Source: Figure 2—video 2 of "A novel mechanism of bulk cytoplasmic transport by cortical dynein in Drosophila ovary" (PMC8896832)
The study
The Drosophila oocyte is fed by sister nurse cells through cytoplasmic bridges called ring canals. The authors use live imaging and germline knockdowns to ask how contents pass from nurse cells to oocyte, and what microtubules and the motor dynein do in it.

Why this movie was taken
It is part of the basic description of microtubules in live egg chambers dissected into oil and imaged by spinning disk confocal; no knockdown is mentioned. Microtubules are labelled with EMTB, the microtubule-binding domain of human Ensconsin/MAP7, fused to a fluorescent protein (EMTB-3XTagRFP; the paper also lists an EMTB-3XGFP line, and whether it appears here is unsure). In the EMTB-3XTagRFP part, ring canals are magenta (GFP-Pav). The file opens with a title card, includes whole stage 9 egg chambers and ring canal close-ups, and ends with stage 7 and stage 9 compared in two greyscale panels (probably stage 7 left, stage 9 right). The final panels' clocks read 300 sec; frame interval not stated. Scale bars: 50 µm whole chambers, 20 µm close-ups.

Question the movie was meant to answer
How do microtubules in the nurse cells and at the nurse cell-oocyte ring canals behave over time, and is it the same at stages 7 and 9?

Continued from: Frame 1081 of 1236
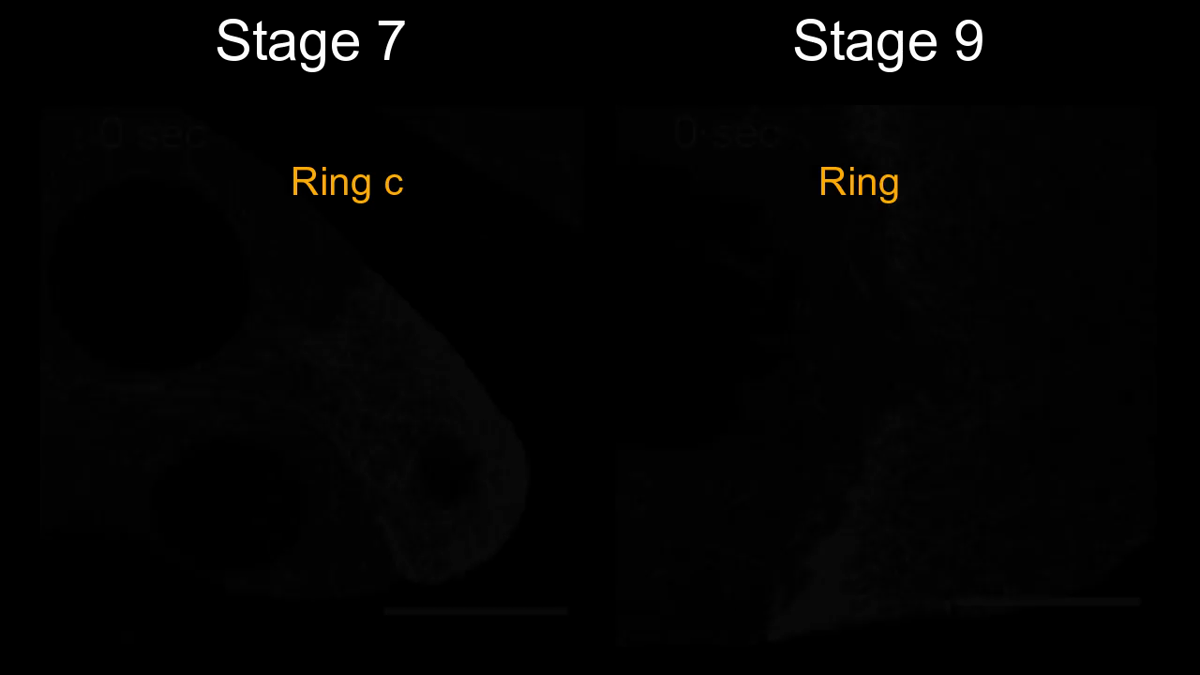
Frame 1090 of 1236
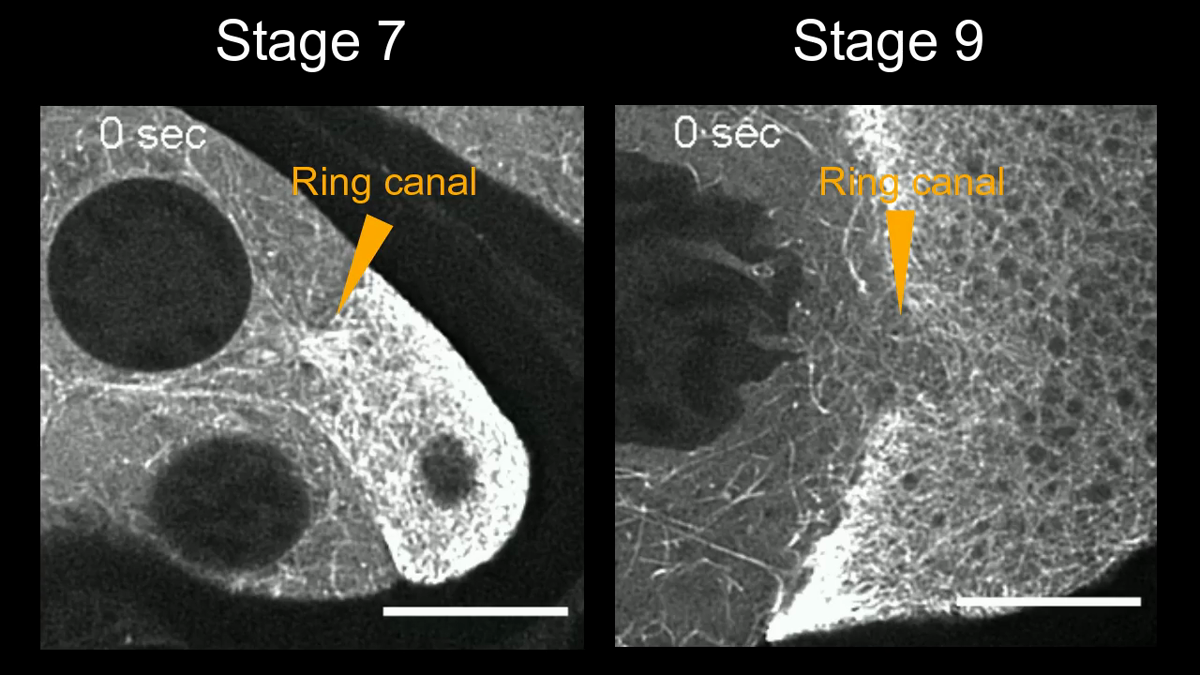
The two germlines are still at 0 s, so the fade-in shows arrangement, not motion. At stage 7, the oocyte's dense mesh narrows into a neck at the ring canal, where filaments lie roughly along the canal axis and merge with fainter nurse cell strands. Microtubules therefore probably span this opening. In other work on earlier stages, oocyte microtubules extend through canals and could serve dynein as tracks, but EMTB cannot show their polarity or which cell made them.

The stage 7 oocyte's probable nucleus still lies in its posterior half, and its mesh is some 15–20% brighter at the posterior than near the canal. Both fit an oocyte that has not finished the known repolarisation, when the posterior organising centre is dismantled, the anterior array forms and the nucleus moves to an anterior corner (PMC6433291).

At stage 9 the authors' label places the canal in the gap of the anterior array, supporting that identification, although no ring marker is shown. Here a looser, less aligned mesh crosses the border, and the adjacent nurse cell nucleus is deeply folded, whereas both stage 7 nuclei are round. Stronger local forces at stage 9 could explain the folding.

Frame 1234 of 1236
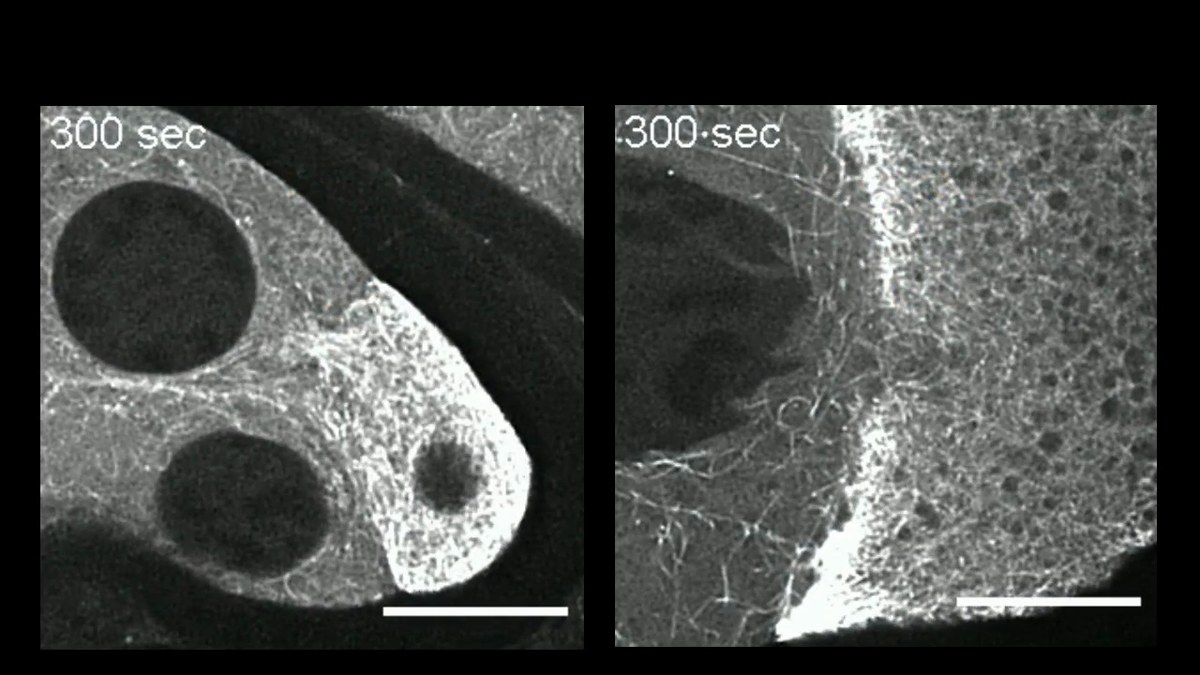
The two stages differ in what happens at the canal. At stage 9 the mesh opposite the canal streams into the oocyte at about 0.02 µm/s, while the oocyte mesh to either side barely drifts. At stage 7 the filaments in the neck also change, keeping only about a quarter of their pattern after 60 s, but they show no net movement in either direction. The stage 7 neck therefore remodels in place rather than delivering a stream.

At stage 7 the oocyte's dense mesh still tapers into the neck after 300 s. Filaments along the canal axis are clearest at 20–140 s and splay more by 260–300 s, but the connection persists and both nurse cell nuclei stay smooth and rounded. The oocyte's border with the lower nurse cell blurs late on, so a slight focus shift is likely. At stage 9 a darker pocket with few filaments opens in the gap around 135–240 s and refills later; the gap stays 10–12 µm wide, and the folded nucleus smooths but keeps some clefts.

Nurse cell cytoplasm advancing into the oocyte, perhaps dragged by microtubules that cortical dynein slides, would explain stage 9; stage 7 would then rely more on transport along spanning microtubules. Only one stage 7 chamber is shown, the stage 9 one was already seen, and no single filament is followed across. The movie supports a stage difference, but does not test dynein.

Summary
The nurse cells feed the oocyte through ring canals, and their microtubules form a mobile mesh, not fixed tracks. In the EMTB-3XTagRFP chamber, curved filaments change within tens of seconds (10–70 s) and throughout 300 s, while nuclei, canals and the oocyte's anterior-rich array largely stay put. A close-up of the same recording shows a Pavarotti-marked canal 5.3–5.7 µm wide. Filaments lie in its lumen at about 195–270 s, and the oocyte mesh just beyond it moves inward at about 0.02–0.03 µm/s.

The EMTB-3XGFP stage 9 chamber behaves similarly. Its oocyte keeps a dense anterior array with a gap at the canal, where mesh streams inward at about 0.02–0.035 µm/s, beside nearly still flanks. A darker pocket opens in the gap at about 125–240 s and then refills. The adjacent nucleus becomes less folded but keeps oocyte-facing clefts at 300 s. At stage 7, the oocyte's denser mesh tapers into the canal and remodels there with no net movement. Replays, fades and enlargements of the same recordings add no independent events.

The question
Largely answered. Nurse cell microtubules rearrange continuously, clearly at stage 9 (frames 223–313 and 706). At stage 9 canals, in two chambers, the EMTB-labelled mesh on the oocyte side moves away from the nurse cell, while the border beside the canal does not (frames 469–553, 1018 and 1234). This supports movement from nurse cells into the oocyte, although no single filament is followed across.

The stages differ: at stage 7 aligned filaments probably span the canal and change in place (frames 1090 and 1234), whereas at stage 9 a looser mesh streams in. With one stage 7 chamber, generality is untested. Sliding of microtubules by motors and carriage by flowing cytoplasm are not separated, and dynein's role is untested here without a knockdown.

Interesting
1. The nurse cell nucleus beside the stage 9 oocyte is furrowed toward it, with EMTB-positive streaks in the folds (frames 709 and 1234); the stage 7 nuclei are round. Microtubule or flow forces might dent the envelope. The folds are clear, their cause uncertain. Image nuclear envelope and microtubules in 3D, then depolymerise microtubules or deplete dynein.

2. The oocyte's anterior array is interrupted over about 10–12 µm, roughly twice the width of the canal measured in the other chamber (frame 1234). Incoming cytoplasm may displace cortical filaments, or the canal's surroundings may lack nucleation or anchoring sites. The gap is clear, its cause is not. Mark the canal, membrane and minus ends together, and photoconvert nurse cell microtubules.

3. Anterior nurse cells have the densest mesh in the TagRFP chamber (frame 316), but not obviously in the GFP one. Density might vary with a cell's position in the cyst, or with focal depth and reporter level. Confidence is low. Measure endogenous tubulin through whole chambers, cell by cell.

